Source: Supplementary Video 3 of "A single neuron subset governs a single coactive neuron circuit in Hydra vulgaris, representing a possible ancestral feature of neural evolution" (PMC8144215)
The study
The authors make transgenic Hydra (strain AEP) that express the calcium indicator GCaMP6s in neurons expressing one of the genes for the neuropeptide Hym-176 or its paralogs, and film living animals to find out what each molecularly defined set of neurons does.

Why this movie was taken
It is one of the basic recordings, one per reporter line, here Hym-176C::GCaMP, with no drug treatment mentioned. The line labels ectodermal neurons of the peduncle (the lower, foot-end part of the body). The grey-scale signal is GCaMP6s fluorescence, brighter when calcium rises; the rest of the body is seen only faintly. The paper mentions a bud attached to the parent polyp in its analysis of this line. Single panel, low magnification; the animal is held between two glass slides 0.1 mm apart and is free to move. Recorded at 30 ms per frame under a fluorescence dissection microscope; played at 4 x real time. No clock or scale bar is visible in the frames supplied.

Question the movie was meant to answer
When and where do the labelled neurons become active, how does the timing compare between them, and does it have any relation to the animal's movements?

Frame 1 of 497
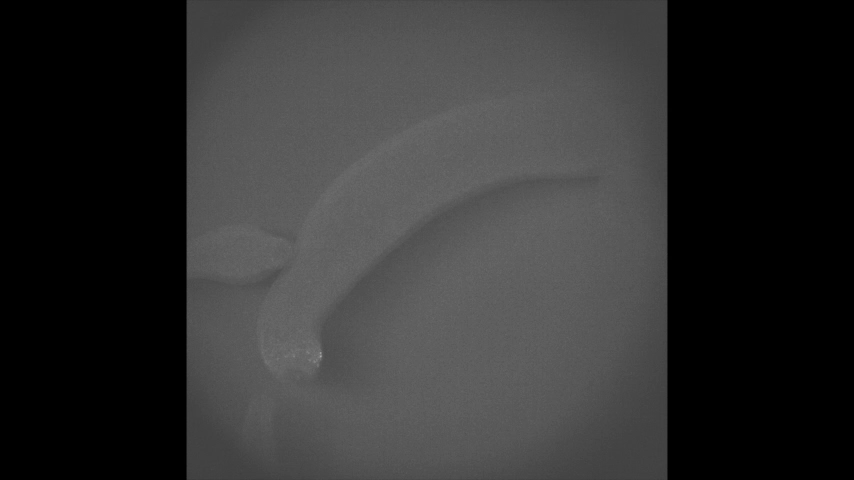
A *Hydra* polyp is a two-layered epithelial tube with a head at one end and an adhesive foot at the other. Its muscle lies in the epithelial cells themselves: ectodermal cells carry lengthwise fibres that shorten the body, while endodermal cells carry mainly circular fibres that narrow and lengthen it. Diffuse nerve nets coordinate these sheets, and from other work, one ectodermal net fires in synchronous bursts with whole-body contraction. Hym-176 itself is known to contract peduncle ectodermal muscle, so the peduncle neurons expressing its paralog Hym-176C are plausible motor neurons. The recording tests whether these neurons fire together, and whether firing accompanies shortening, in the parent and in the bud, which builds its own foot and nerve net while still joined to the parent.

The parent is now extended, its long, gently curved column showing no sign of a contraction. An elongated bud projects from its lower column. The labelled neurons appear as small, weak puncta in a band just above the foot, clearest along one edge, where the tissue is probably seen edge-on; the upper column shows none, matching the reporter's restriction. This dim signal probably reflects resting calcium, though one frame cannot exclude weak activity. No comparable puncta stand out in the bud.

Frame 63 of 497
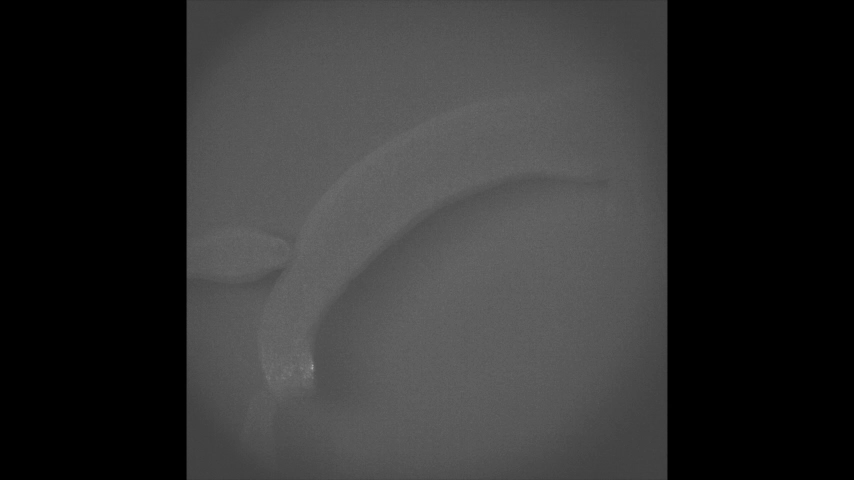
The parent is lengthening its lower body while the Hym-176C neurons stay at their low signal. The peduncle becomes narrower, its tight inner bend opens, and the neuron band moves gradually away from the bud's attachment, with its puncta spreading along the body axis. Narrowing together with lengthening fits a fluid-filled tube whose ectodermal lengthwise fibres are relaxing, perhaps while endodermal circular fibres squeeze. It may be the tail of recovery from a contraction before the recording began, so the peduncle was probably less fully extended at the start than my first note implied. Passive sliding of the foot would not by itself explain the narrowing.

The same scattered puncta persist without a shared calcium rise; the brighter edge cells and small flickers probably reflect viewing angle and tissue movement. This supports reading the dim signal as baseline. Silence during elongation is compatible with a contraction-linked role, but cannot yet establish it. The bud shows no labelled activity either.

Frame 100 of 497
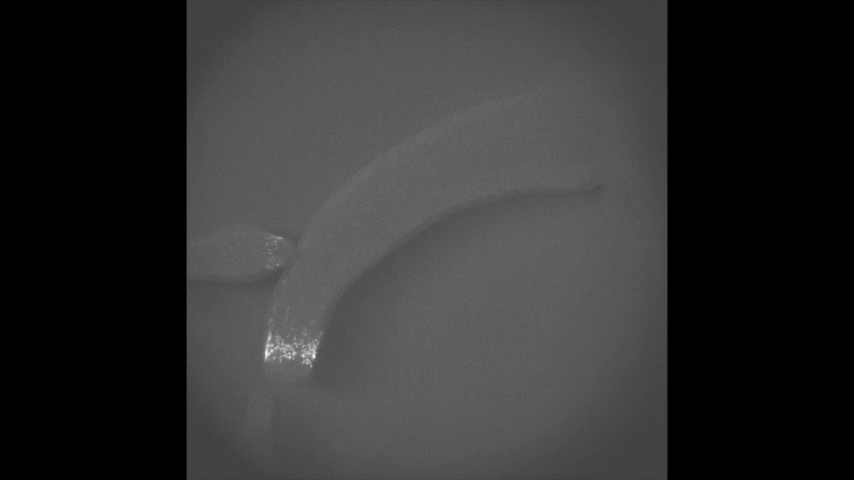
The Hym-176C neurons have now fired, bud first and parent later. Calcium rises within about a frame in a ring of neurons at the bud's base, beside its attachment, and stays raised while the parent's neurons remain dim. About 11 frames later, a little over a second, the parent's peduncle neurons brighten together around the ring, with fine neurites running up the column. Each net thus activates as a unit, but the two are not locked together. The lag suggests separate pacemakers, though delayed signalling from bud to parent remains possible. Gap junctions of innexin-2, found in other work on neurons of the lower peduncle and of late-stage buds (PMC3882753), could provide the synchrony within each net.

The parent's calcium rise comes before most of the movement. The ring then shortens, widens and moves toward the bud as the column's bend flattens, consistent with ectodermal muscle contraction. Crowding alone cannot explain the brightening, which came first. Whether these neurons drive the shortening is untested, and too little of the bud is visible to judge its movement.

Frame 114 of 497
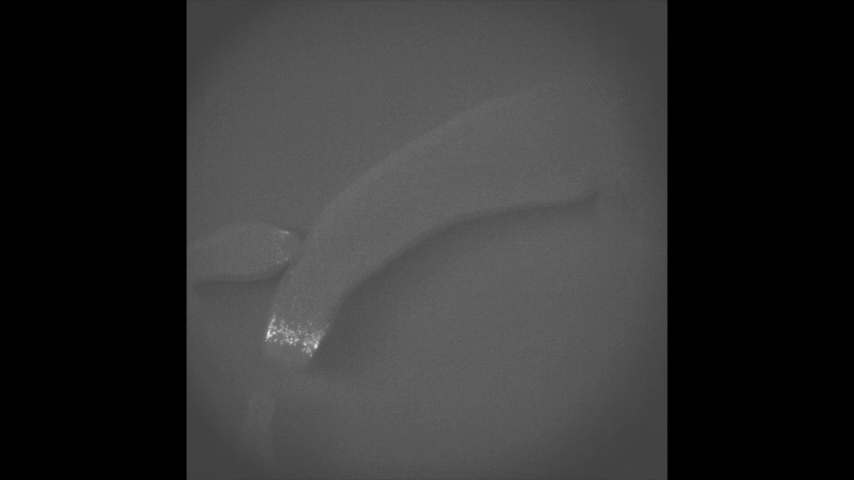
The parent is still contracting while calcium in its Hym-176C neurons declines from the first pulse. The peduncle ring dims steadily by about a quarter, together around its circumference, and the fine neurites above it fade, so the pulse decays as a unit, as it began. GCaMP6s clears slowly, so firing may have stopped soon after the abrupt rise. Meanwhile the foot end keeps drawing gradually up toward the bud, more slowly than at first, and the column broadens and straightens. Movement that follows the calcium rise and continues into its decline fits neurons triggering slower ectodermal muscle, although other nerve nets or epithelial conduction could sustain the shortening.

The bud's neurons, which rose first, have dimmed further and are now only weak puncta, so the bud's earlier phase persists through the decay. The bud's base shifts toward its attachment and its body tilts and seems slightly broader; it may be contracting too, but the parent's movement could drag it, and its far end remains hard to see.

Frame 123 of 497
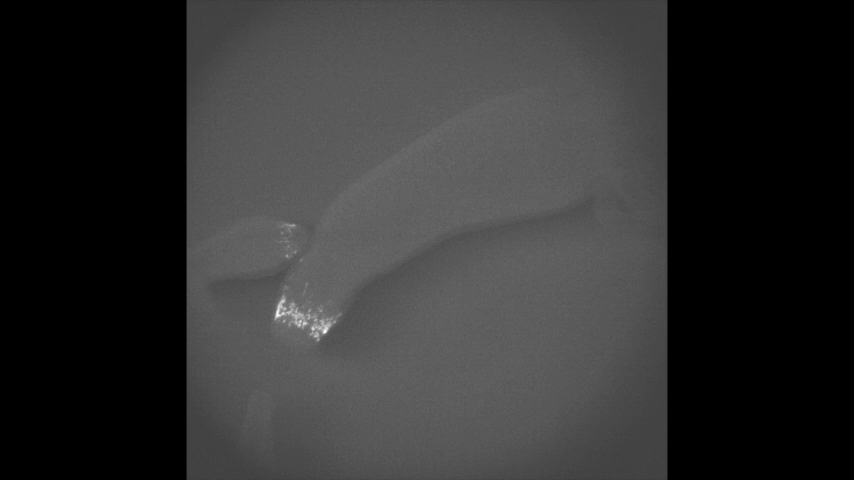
The Hym-176C neurons fire again before their calcium has returned to rest, about 29 frames (roughly 3.5 s) after the parent's first pulse. The parent's ring dims further, then brightens abruptly around its circumference, and the neurites above it reappear, including a short stretch near the bud's attachment. This repeated, net-wide recruitment fits a synchronously coupled circuit driven by a pacemaker.

The parent leads this time, but only just: the bud's neurons are still weak when the parent's rise, and brighten about one frame later. The reversed order weakens the idea that the bud always triggers the parent. Two loosely coupled pacemakers, or a signal able to cross in either direction, would fit better.

During the decline the foot creeps on at a slow, steady pace, so residual tension persists between pulses. It then speeds up several-fold within about a frame of the new rise, as the ring is drawn toward the bud and the column thickens. Each pulse therefore seems to add a step of shortening, though causation remains untested. The bud also looks shorter and rounder, so dragging alone is less likely.

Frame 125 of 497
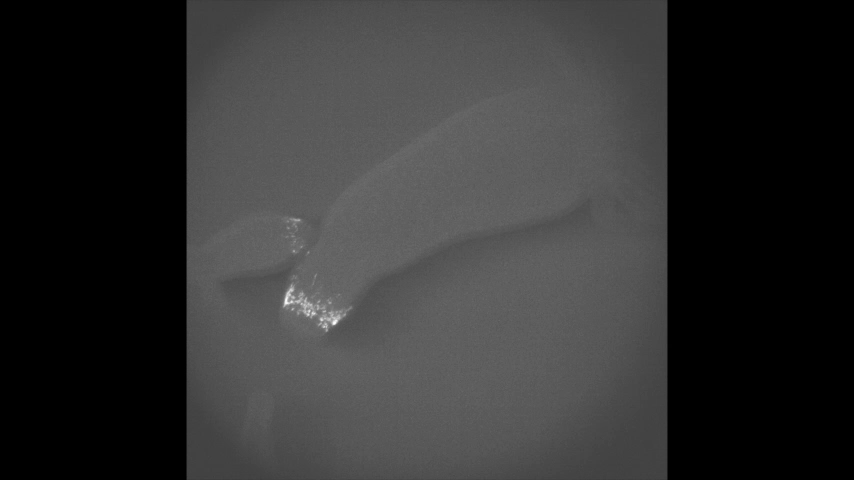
The parent is now in the mechanical phase of the second pulse: its Hym-176C neurons have stopped brightening and hold a high signal while the body shortens. The ring and the neurites above it keep nearly the same calcium level as the foot end moves quickly toward the head, so movement again lags the neural rise. The plateau could be sustained firing or slow GCaMP6s clearance.

The bud's attachment also moves headward, by a good part of the foot's displacement, while the head end hardly shifts. The column above the bud is therefore shortening too, although it contains no visible labelled neurons. The peduncle net probably works alongside a body-wide contraction system, such as another nerve net or conducting epithelium, rather than producing all the shortening itself.

The bud's neurons stay active, and its far end approaches its base faster than the base moves, strengthening the case that the bud contracts actively.

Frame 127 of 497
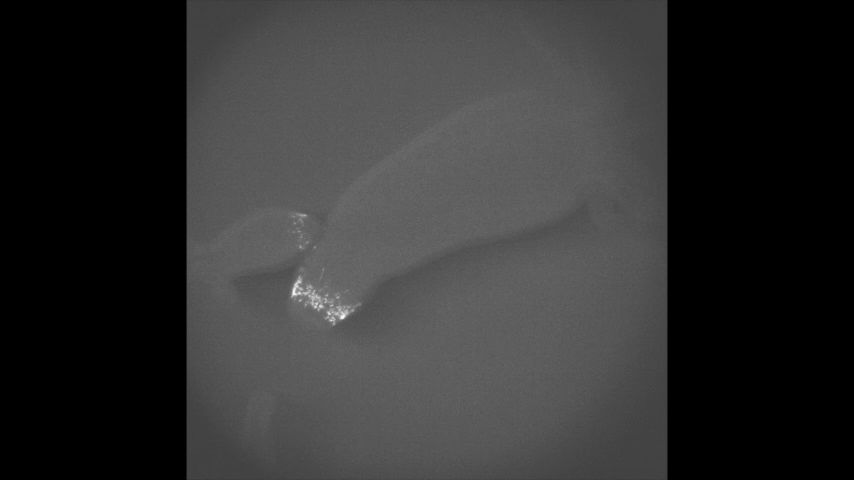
The second contraction is still running, with no sign of a third calcium pulse in the Hym-176C neurons. The parent's ring and the neurites above it stay near their plateau, yet the foot end keeps moving steadily headward while the head barely shifts. The shortening therefore needs no further rise in calcium. Ectodermal muscle may still be developing tension from the earlier activation, although slow GCaMP6s clearance could hide continued spiking.

The peduncle ring advances somewhat farther than the bud's attachment, so tissue between them is shortening, while the attachment's own headward movement shows that the unlabelled column above contributes too. This continues to fit local peduncle contraction within a body-wide response.

The bud's neurons remain visibly active, without a clear new rise. Its far end again moves toward its base faster than the base is carried along, leaving a shorter, rounder body. The parent's pull would not readily explain this, so the bud's own muscle is probably contracting.

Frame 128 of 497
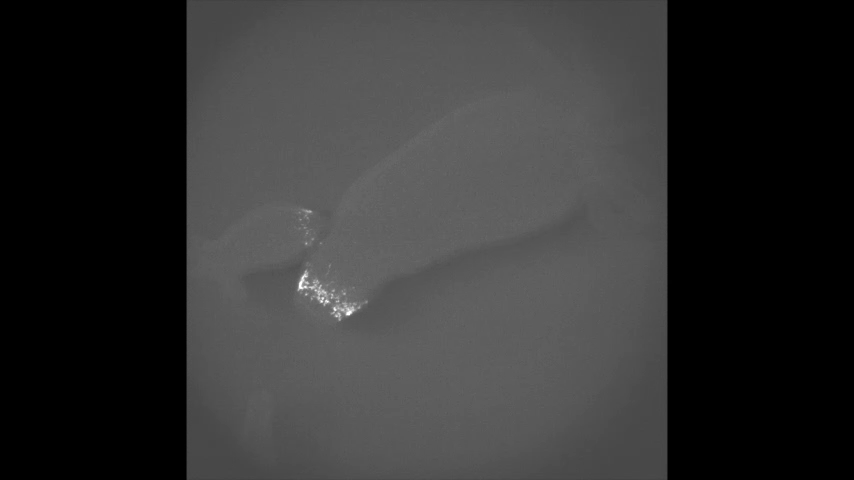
The parent's column carries most of the shortening in this step, while calcium in the Hym-176C neurons holds near its plateau. The peduncle ring and the bud's attachment travel headward by almost the same distance, and the head end hardly shifts. The peduncle between them therefore shortens little, and most of the foot's movement comes from tissue above the bud, where no labelled neurons are visible. This differs from the previous interval, when the ring gained more clearly on the attachment. The peduncle muscle may be nearing its limit, but one short step cannot show that.

The balance strengthens the case for a body-wide contraction signal, with the peduncle net as its local, foot-end part. The ring shows no third pulse; its fine neurites look marginally fainter, a change too small to call a decline.

The bud's neurons also remain bright, and its faint far end still seems to close on its base, consistent with its own continuing contraction.

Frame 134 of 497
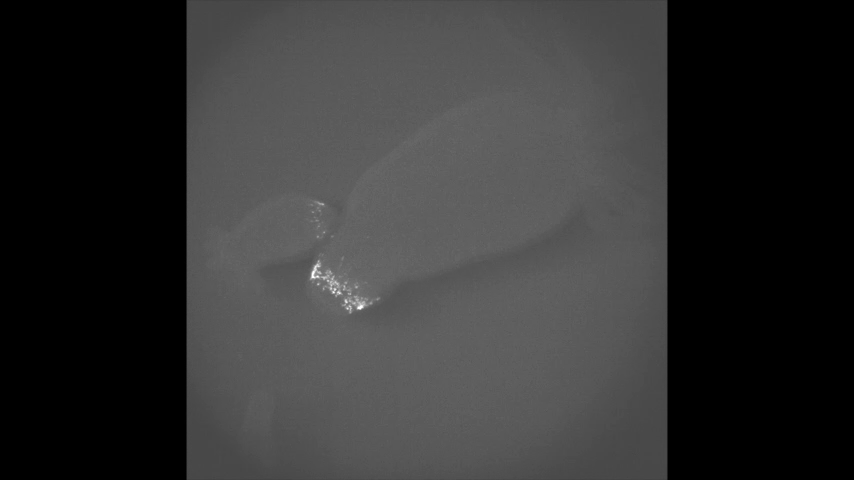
The parent keeps shortening while calcium in its Hym-176C neurons begins to decline. The peduncle ring dims slightly around its circumference and the fine neurites above it fade more clearly, so the faintness I hesitated over in the last note was probably the start of this decay. No third pulse interrupts it. The foot still moves steadily headward, so shortening again outlasts the peak signal, as expected if slower muscle follows the neurons.

The peduncle ring and the bud's attachment advance almost equally, now over several frames. This supports the idea that the peduncle has nearly finished its own shortening and is being carried by contraction of the unlabelled column above. That column grows broader as it shortens, probably because the enclosed gut fluid is pushed outward.

The bud's neurons dim slightly too, while its body becomes shorter and rounder and its far end gains on its base. Its own muscle therefore probably remains contracted beyond the neural peak, as in the parent.

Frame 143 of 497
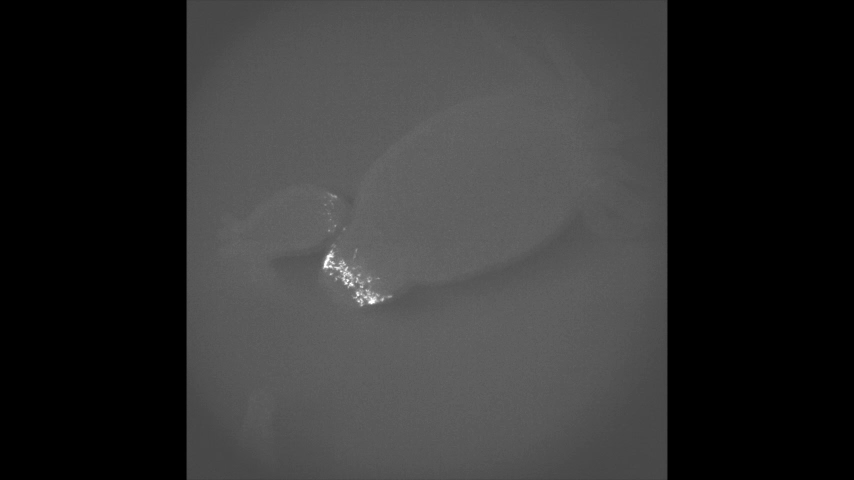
The parent's Hym-176C neurons fire a third pulse, about 20 frames after the second, so the decline in my last note was another gap within a continuing burst. Calcium falls slowly for most of the interval, then rises around the whole peduncle ring within a few frames, and the fine neurites above it reappear, including the short stretch near the bud's attachment. Signal returning in all these parts together again fits a pacemaker driving an electrically coupled net.

The bud's neurons have not joined: they dim throughout and are now weak puncta. The parent leads again, as in the second pulse, though the bud followed that one about a frame late and may still respond.

The foot drifted headward ever more slowly through the gap, then roughly doubled its speed within a frame or so of the new rise. This supports the idea that each pulse adds a step to tension left by the previous one. The ring and the bud's attachment quicken together and still move almost equally, and the column broadens, so the unlabelled column remains the main site of shortening and shares in the response.

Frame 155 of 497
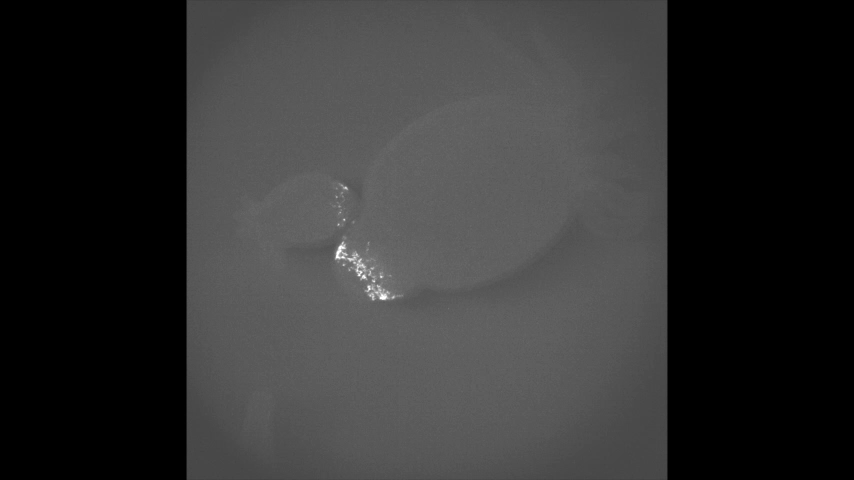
The bud's Hym-176C neurons fire as a separate event, and the parent fires its fourth pulse just after. The bud's puncta stay weak for the first half of the interval, then brighten together across the bud's base, about 10 frames after the parent's third pulse, while the parent's ring and fine neurites are still fading. Some four frames later, at the very end of the interval, the parent's ring brightens abruptly again. The bud trailed the second pulse by about a frame, so this event, falling between two parental pulses, argues against fixed relay in either direction. It fits a semi-independent bud pacemaker, although each net could still influence the other's timing.

The bud becomes shorter and rounder, and its faint far end seems to approach its base faster after the calcium rise, consistent with activation of its own muscle.

The parent's ring and the bud's attachment again move headward together, but progress slows in the second half. The broad parent column may be near its contraction limit, so a new pulse may now add less than the earlier ones did.

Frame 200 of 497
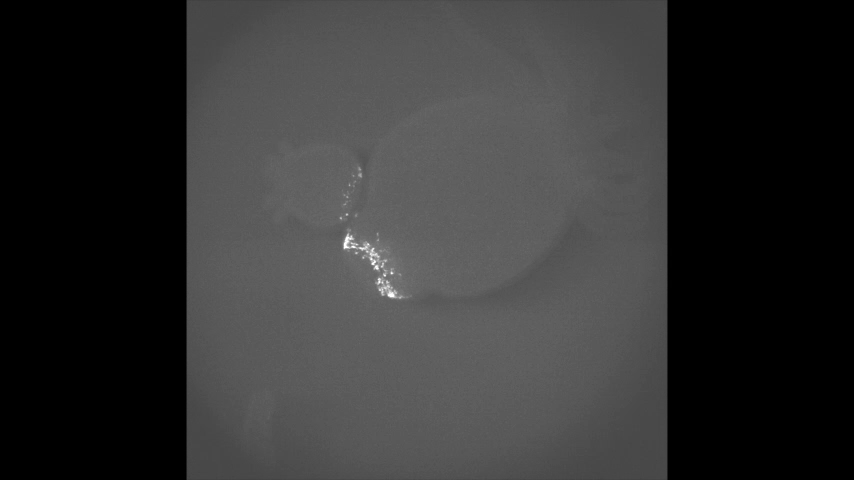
The parent's Hym-176C net fires its fastest train of pulses while the column reaches its contraction limit. After the pulse at the start of the interval, the whole ring and the neurites above it rise together three more times, only about 11 to 16 frames apart (roughly 1.3 to 2 s). Each rise is modest, because the next pulse arrives before calcium has fallen far, so the ring stays near its highest level throughout. Foot movement slows markedly after the first part and almost stops, with the column nearly globular. Rapid firing with little further travel fits maintained tension in tissue that can hardly shorten more. The ring curves inward, as if the foot is being drawn into the broad lower column.

The bud moves more. Its own neurons fire twice, once a few frames after a parental pulse and once between two of them, so its timing remains loose. Its rhythm is slower than the parent's, but it has quickened too, which would fit a drive shared by both animals. The bud shortens into a near-sphere, its tentacles standing out from the far end, and swings about its attachment, which may be passive.

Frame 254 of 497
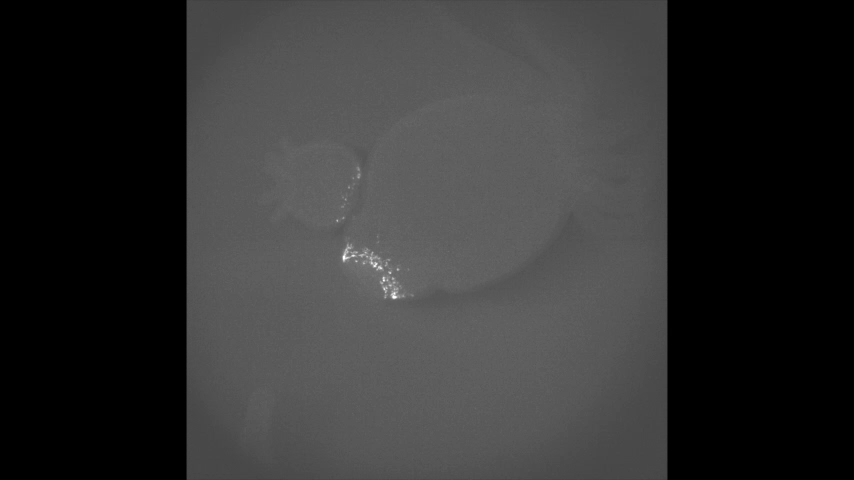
The parent passes from holding its contraction to the start of relaxation as its Hym-176C pulses become less frequent. Two more net-wide pulses occur, now about 17 and then 21 frames apart, where the fastest were 11 apart, and calcium falls further between them. For roughly the first half of the interval the ring is almost still. Its bud-facing edge then begins to slide away from the bud's attachment, faster toward the end. The second pulse comes after this slide has begun: the slide slows a little for several frames and then quickens again, so the pulse may brake relaxation without reversing it. The opposite edge barely shifts and the column narrows only slightly, so the peduncle leads. The puncta spread apart and the drawn-in foot tissue bulges out again, as expected if ectodermal muscle loses tension and gut fluid pushes the wall outward. Slower firing may let tension lapse, although a shared cause is possible.

The bud's neurons fire with both pulses, almost together with the first and about two frames after the second, so the two nets can come close to synchrony. The bud's body stays round, but its tentacles look longer.

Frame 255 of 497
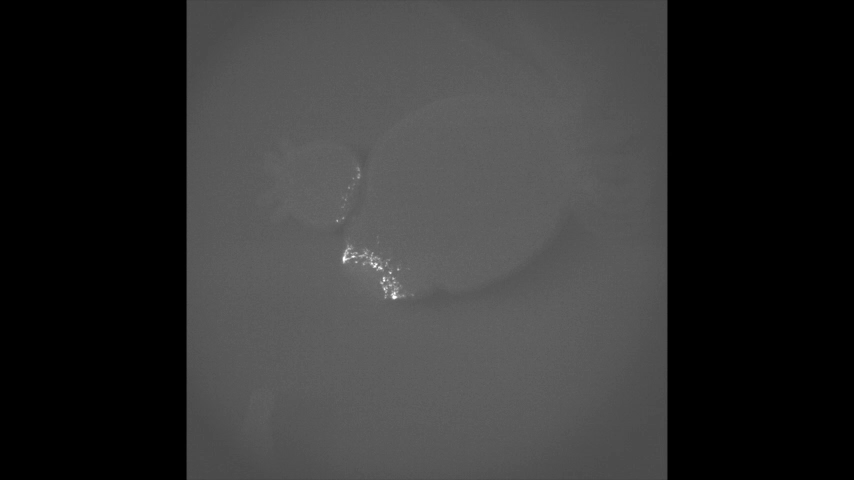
The peduncle keeps relaxing on its bud-facing side, with no new pulse in the Hym-176C neurons. In this single step the edge of the ring nearest the bud slides slightly farther from the bud's attachment. The middle of the ring barely shifts, and its opposite edge, the faint stretch of neurite in the column above and the bud's own neurons all stay in place. The movement therefore comes from local lengthening of that sector, not from drift of the whole animal. Muscle tension is probably falling unevenly around the peduncle, although contact with the glass could also hold the opposite side back.

Brightness in the parent's ring and in the bud's weak puncta is essentially unchanged, so the slow calcium decline cannot be judged over so short a step. Release continuing without a calcium rise fits passive yielding of the ectodermal muscle, and the column remains globular, so whole-body elongation has not visibly begun.

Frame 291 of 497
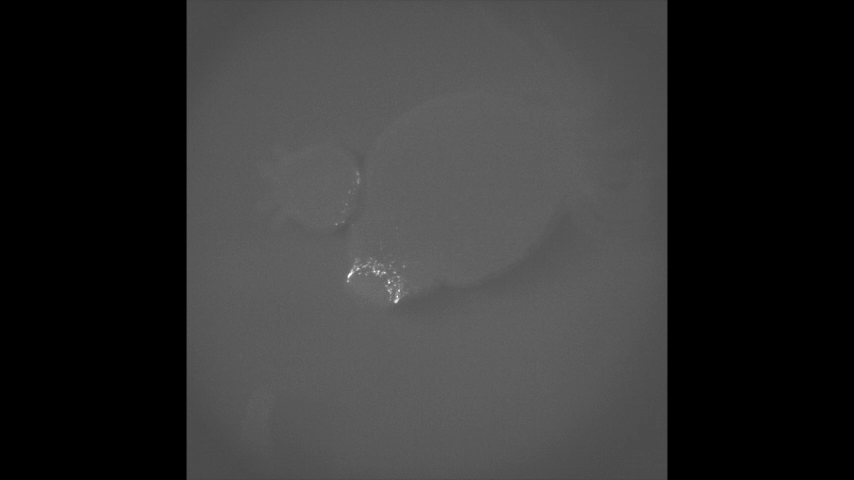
The peduncle goes on relaxing and its foot-end tissue re-emerges, although the parent's Hym-176C net fires another strong pulse early in the interval. The ring and the short neurites above it brighten together, by nearly half over the level just before, about 23 frames after the previous pulse, and then fade steadily around the whole circumference to their lowest level since the contraction began. The slide of the ring's bud-facing edge slows to about half its speed for several frames after the pulse, then recovers, without reversing. A single pulse may therefore generate a little muscle tension, enough to brake the relaxation but not to restore shortening. The wider contraction drive may also be waning.

The opposite edge now shifts a little too, but much less, so release remains uneven. The puncta spread into a wider arch as the foot tissue bulges past them into a rounded dome, consistent with gut fluid pushing out a slackening wall. The column above remains broad: the foot end still leads.

The bud's neurons fire as well, about six frames after the parent's, and then fade. The bud remains round, so its pulse brings no obvious movement either.

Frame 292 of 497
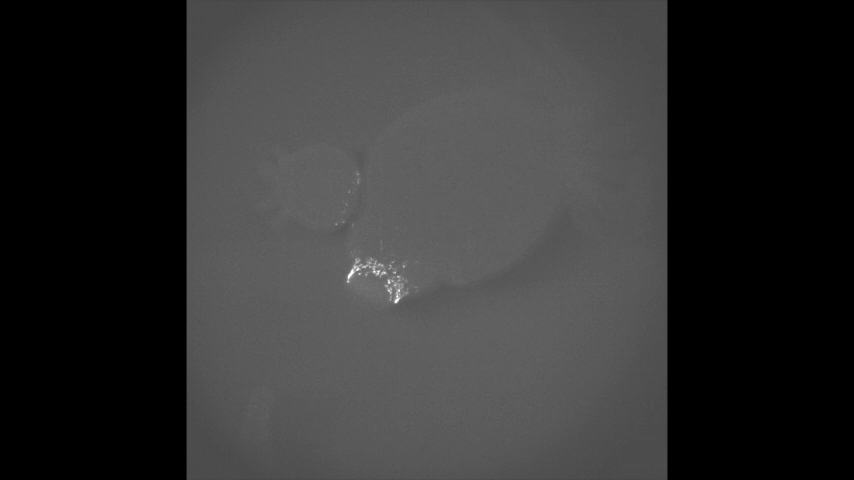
The parent's Hym-176C net fires a clear new pulse in mid-relaxation, about 33 frames after the last, the longest gap since the contraction began. Within this single step the neurons brighten around the whole peduncle ring, and dimmer cells become visible among the bright ones. The fine neurite in the column above reappears, as do processes at the ring's outer margin and a small spot beside the bud's attachment, probably part of the parent's net. Recruitment this fast and widespread fits electrical coupling, although one step cannot resolve where the pulse began. The lengthening intervals suggest a pacemaker that is slowing down rather than one that has stopped.

The ring's two edges and the foot dome have not visibly moved, so calcium again rises before any shortening, and neither crowding nor a change of shape can explain it. Whether the slackened peduncle re-contracts, or merely slows its release as it did after the previous pulse, will test the link to muscle.

The bud's own neurons stay weak, so the parent leads or fires alone.

